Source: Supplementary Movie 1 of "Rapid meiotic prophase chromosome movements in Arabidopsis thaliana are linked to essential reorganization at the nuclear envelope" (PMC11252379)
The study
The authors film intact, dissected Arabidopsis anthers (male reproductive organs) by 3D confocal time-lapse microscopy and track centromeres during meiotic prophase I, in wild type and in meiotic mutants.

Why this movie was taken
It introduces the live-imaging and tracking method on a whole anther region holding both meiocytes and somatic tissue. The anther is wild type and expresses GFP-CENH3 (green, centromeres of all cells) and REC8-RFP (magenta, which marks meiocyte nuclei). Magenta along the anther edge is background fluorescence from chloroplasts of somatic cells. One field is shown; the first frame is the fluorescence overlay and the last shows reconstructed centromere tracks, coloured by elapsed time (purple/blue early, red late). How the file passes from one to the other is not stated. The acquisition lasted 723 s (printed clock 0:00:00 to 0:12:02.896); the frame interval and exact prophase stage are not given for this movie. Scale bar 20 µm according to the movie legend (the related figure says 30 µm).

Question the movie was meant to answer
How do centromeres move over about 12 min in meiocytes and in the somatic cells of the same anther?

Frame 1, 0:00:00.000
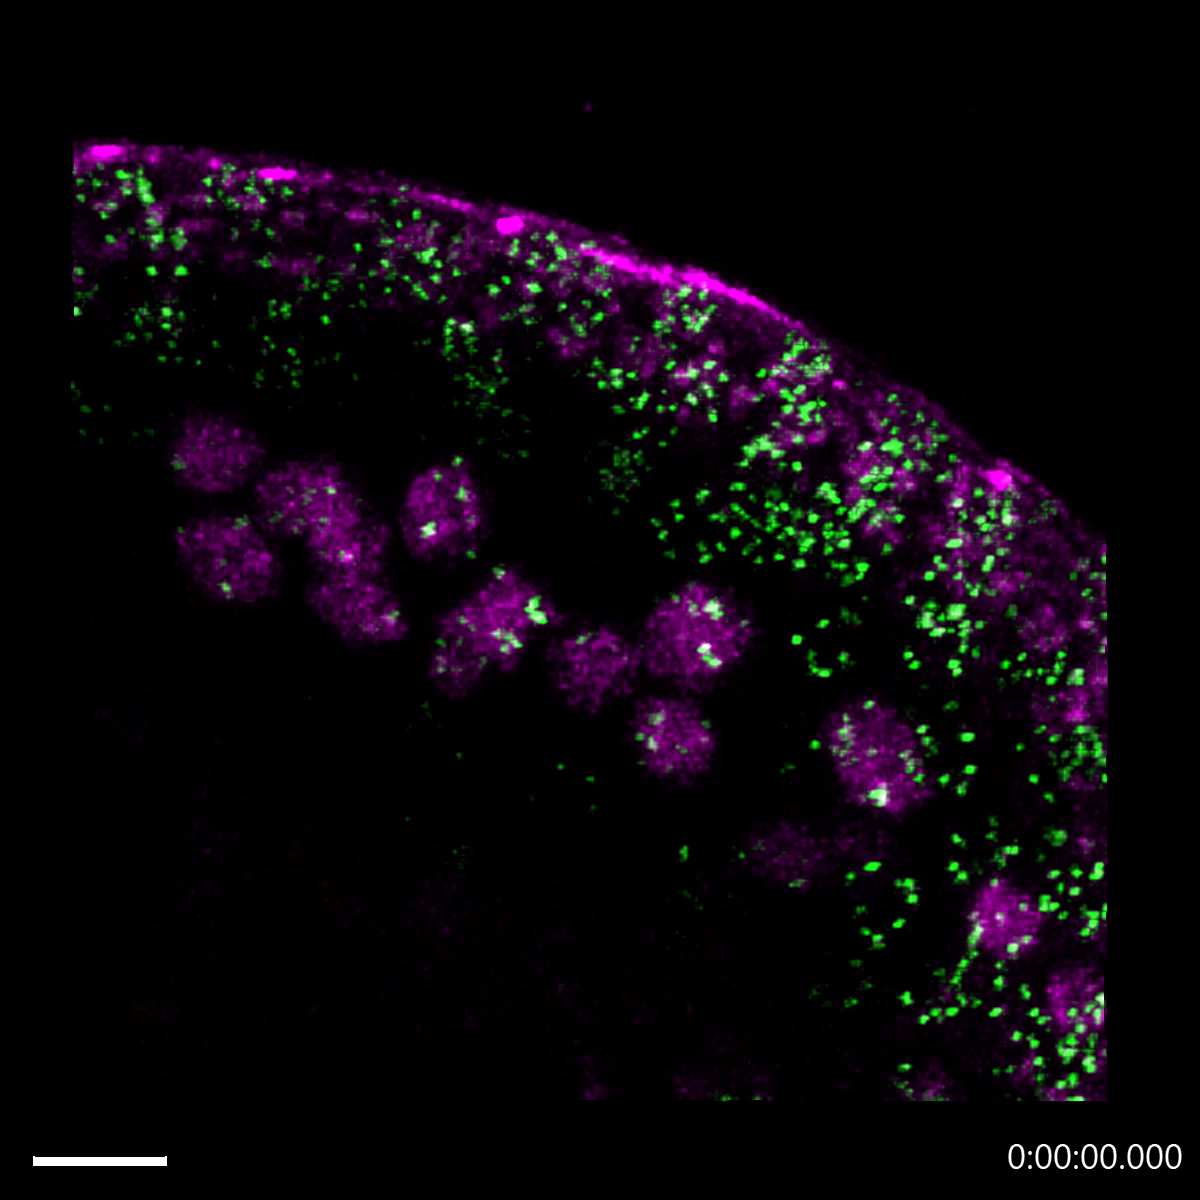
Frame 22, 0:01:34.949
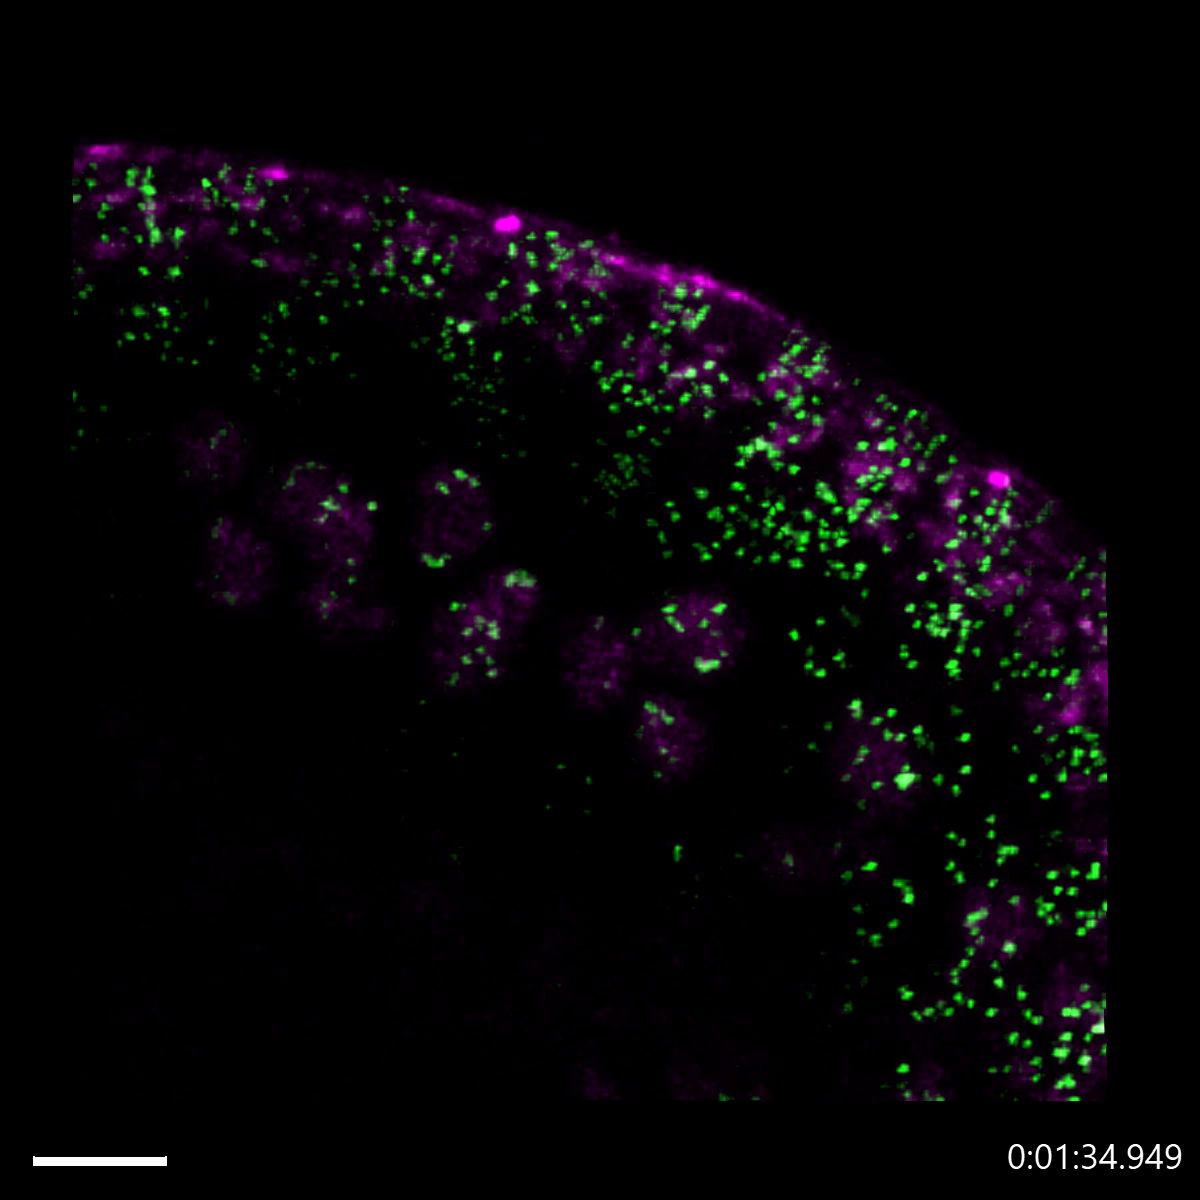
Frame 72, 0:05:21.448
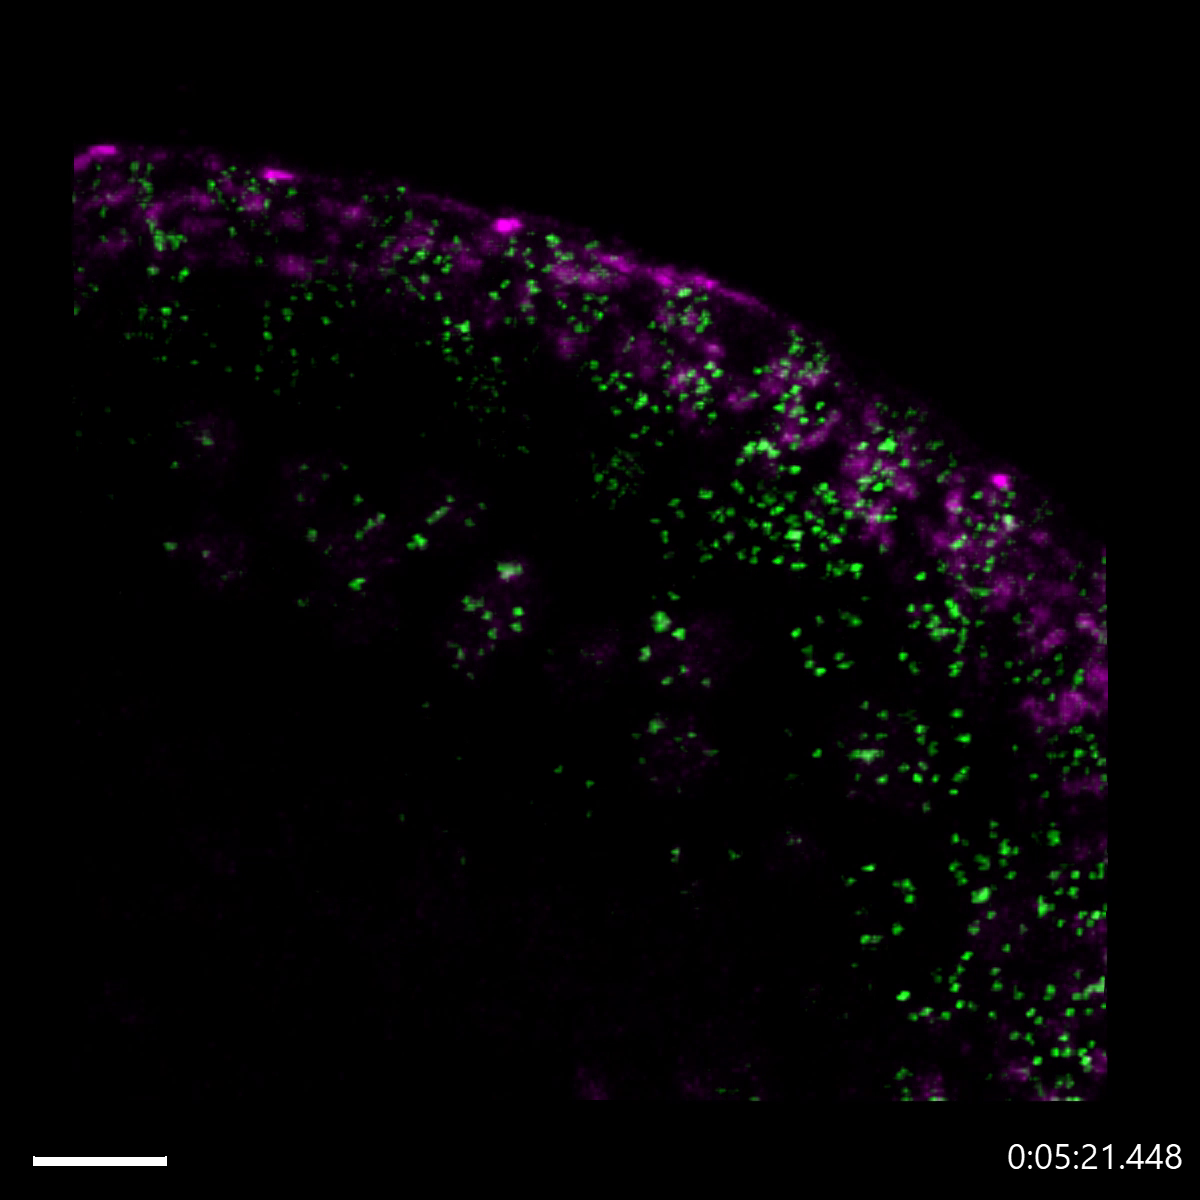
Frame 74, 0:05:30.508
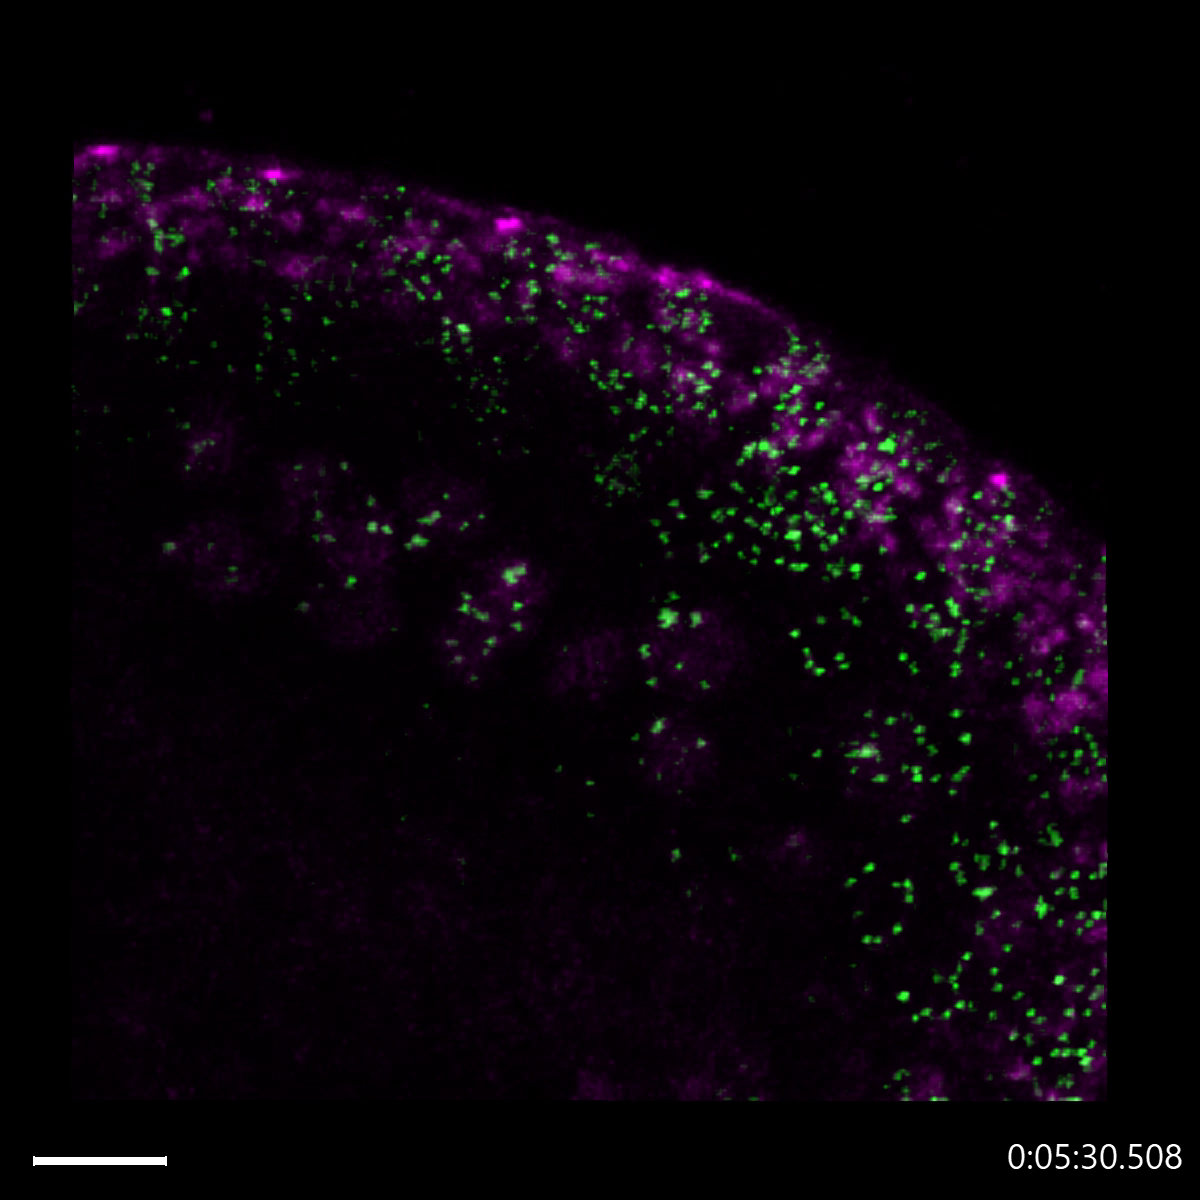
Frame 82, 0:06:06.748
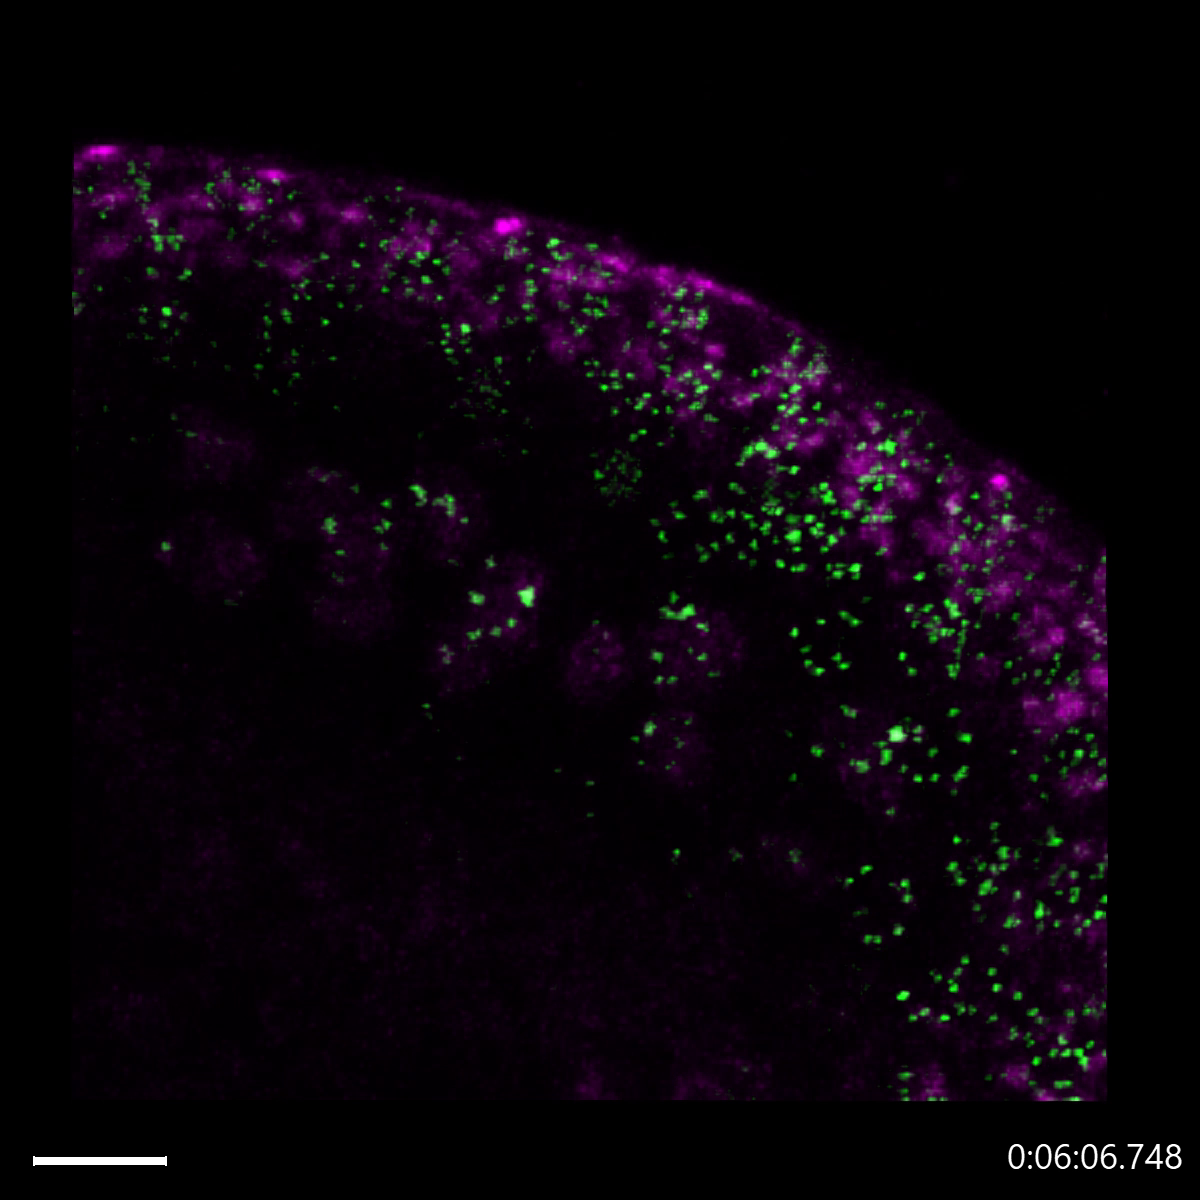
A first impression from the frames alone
A REC8-negative nucleus with many fine, weak CENH3 foci seems to spread outward over 12 min. Seen: at the start this nucleus is a compact cluster of many small, dim foci, unlike the fewer, brighter foci of nearby somatic nuclei. In late overlays (about 9:53 to 12:00, frames 132-160) the few foci still visible form a looser, wider ring. In the track view the early paths lie near the core, while many later ones (from about 9 min) lie at several edges, so by eye the cluster widens by roughly half. Cumulative tracks can only grow, but this order in time, on more than one side, is what spreading predicts and drift in one direction does not. Known: anther tapetal cells can become binucleate or polyploid around meiosis. Inference: the nucleus may be swelling or decondensing, for example a tapetal nucleus after mitosis, a nucleus entering division, or a photodamaged one. Sliding through the focal plane and false links between crowded dim foci are the main rivals.

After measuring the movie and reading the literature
One dim nucleus narrows, then widens; swelling unproven
In one nucleus beside the meiotic cells, the faint centromere spots draw slightly together and then move apart again rather than steadily spreading, a change of about one camera pixel whose cause the flat movie cannot show.

The claim needs a measurement of nuclear size in three dimensions. That cannot be made: the movie is a projection of 11 slices 1.57 µm apart, recorded at 256 x 256 pixels. The changes discussed here are about one recorded pixel, in one nucleus of one movie.

The nucleus is real. It lies between the wall and the meiocytes, has about 20 small dim foci per projection and no meiocyte-like REC8. Late frames show a looser, partial ring.

It does not spread steadily. With a fixed number of foci, drift corrected and neighbours excluded, the radius goes from about 25 px to 21.5 px by frames 81-100 and back to about 25 px. The late rise, 18-19%, exceeds that in 14 of 14 and 22 of 22 somatic patches for two masks, but is absent with the smallest mask. Net change over the movie is -1% or +13% depending on the mask. The early narrowing also depends on it: -17% or -4%. In the authors' tracks the outer limit is the same at the start and the end, although newly painted pixels lie farther out late, as the reader said. Painted area grows by accumulation and doubles even in a second dim nucleus.

I first thought fading and newly started tracks made the ring. My tests went against that: simulated fading narrows the cluster, and none of 119 late additions at the edge is isolated. The target also lost more signal than 18 patches of similar brightness, though a second dim nucleus lost still more.

What remains is slow rearrangement of foci or tilt of the nucleus; these are not separable here. The pattern changes faster than in typical somatic patches, like a second dim nucleus, and far slower than in three meiocytes. Inward movement of outer foci, which would fit an early division, is within the error of my tracker for the best focus, and no plate or separating groups appear.

Tapetal identity is inferred from position, focus number and a similar lone nucleus in one other anther. Live imaging already showed tapetal cells becoming polynucleate, not before zygotene (PMC6559805), and this movie is staged zygotene/pachytene. The source paper draws the cluster in Fig. 1d without comment and pools somatic centromeres in Figs 2, 3 and Suppl. Figs 1-3.

Verdict: nucleus and late ring seen; one-way spreading and swelling not supported; cause of the small narrowing and re-widening unknown.

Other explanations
1. Swelling or decondensation (the reader's view), about 10%. For: re-widening beyond all sampled patches, +13% net with one mask, later paint farther out. Against: -1% net with another mask, nothing with the smallest mask, fixed outer track limit, flat median radius. Decisive test (3D radius, envelope) unavailable.
2. Tilt, rotation or z slide: part of the best explanation and not separable from focus rearrangement. For: coarse 1.57 µm slices, 4-6 px xy drift, static patches decorrelate to a median 0.58. Against: neighbouring foci largely stay in place. Not tested in 3D.
3. Chromosome congression or other endomitotic step, about 10%. For: about 20 foci; outer foci B and C move inward (39 to 20 and 36 to 25 px); three arms painted outside-in (rho -0.32, -0.24, -0.69). Against: 60 wall reference foci wander a median 5 px and 10% of them 15 px or more in the same tracker, so C's 11 px is within error; the lower-right patch goes outward (rho +0.26); no plate or separating groups.
4. Fading or display artefact alone, about 10%: the ring look may be helped, but the simulation went against it.
5. Photodamage or a REC8-poor meiocyte, about 5% together: no separate evidence; the second is contradicted by pattern persistence.

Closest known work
Nearest opened: PMC6559805 (passages). It films Arabidopsis tapetal cells becoming polynucleate by endomitosis, not seen before zygotene. Same tissue and stage window; it shows no centromere positions in the passages read.
PMC11252379 (source, opened): same nucleus drawn in Fig. 1d; somatic centromeres pooled.
PMC4700667 (passages): CENH3-GFP dots count chromosomes, and induced endomitosis multiplies them; not tapetum over minutes in the passages read.
PMC10952600: abstract only; barley tapetum endomitosis.
What is left as new: one nucleus whose projected centromere cluster narrows and re-widens by 17-19% at one mask size, cause unknown. Too little to claim as a finding.

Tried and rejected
My first account, that fading, new tracks and neighbours make the late ring, did not survive: simulated fading narrows the cluster, and 0 of 119 late edge additions are isolated (touching earlier paint does not prove continuous tracks). Neighbour foci add only part: 27.4 px with them, 25.2 without, at the end. Anaphase or plate: no two separating groups in 5-frame averages (by eye). Meiocyte-like motion: rejected by pattern correlation. Repeated frames: none. Single-focus tracking: too error-prone, A merges with a bright focus and B passes through near-zero signal. One script failed on import. 'Not real' in the novelty field refers to one-way spreading; the late re-widening is seen but mask-dependent.

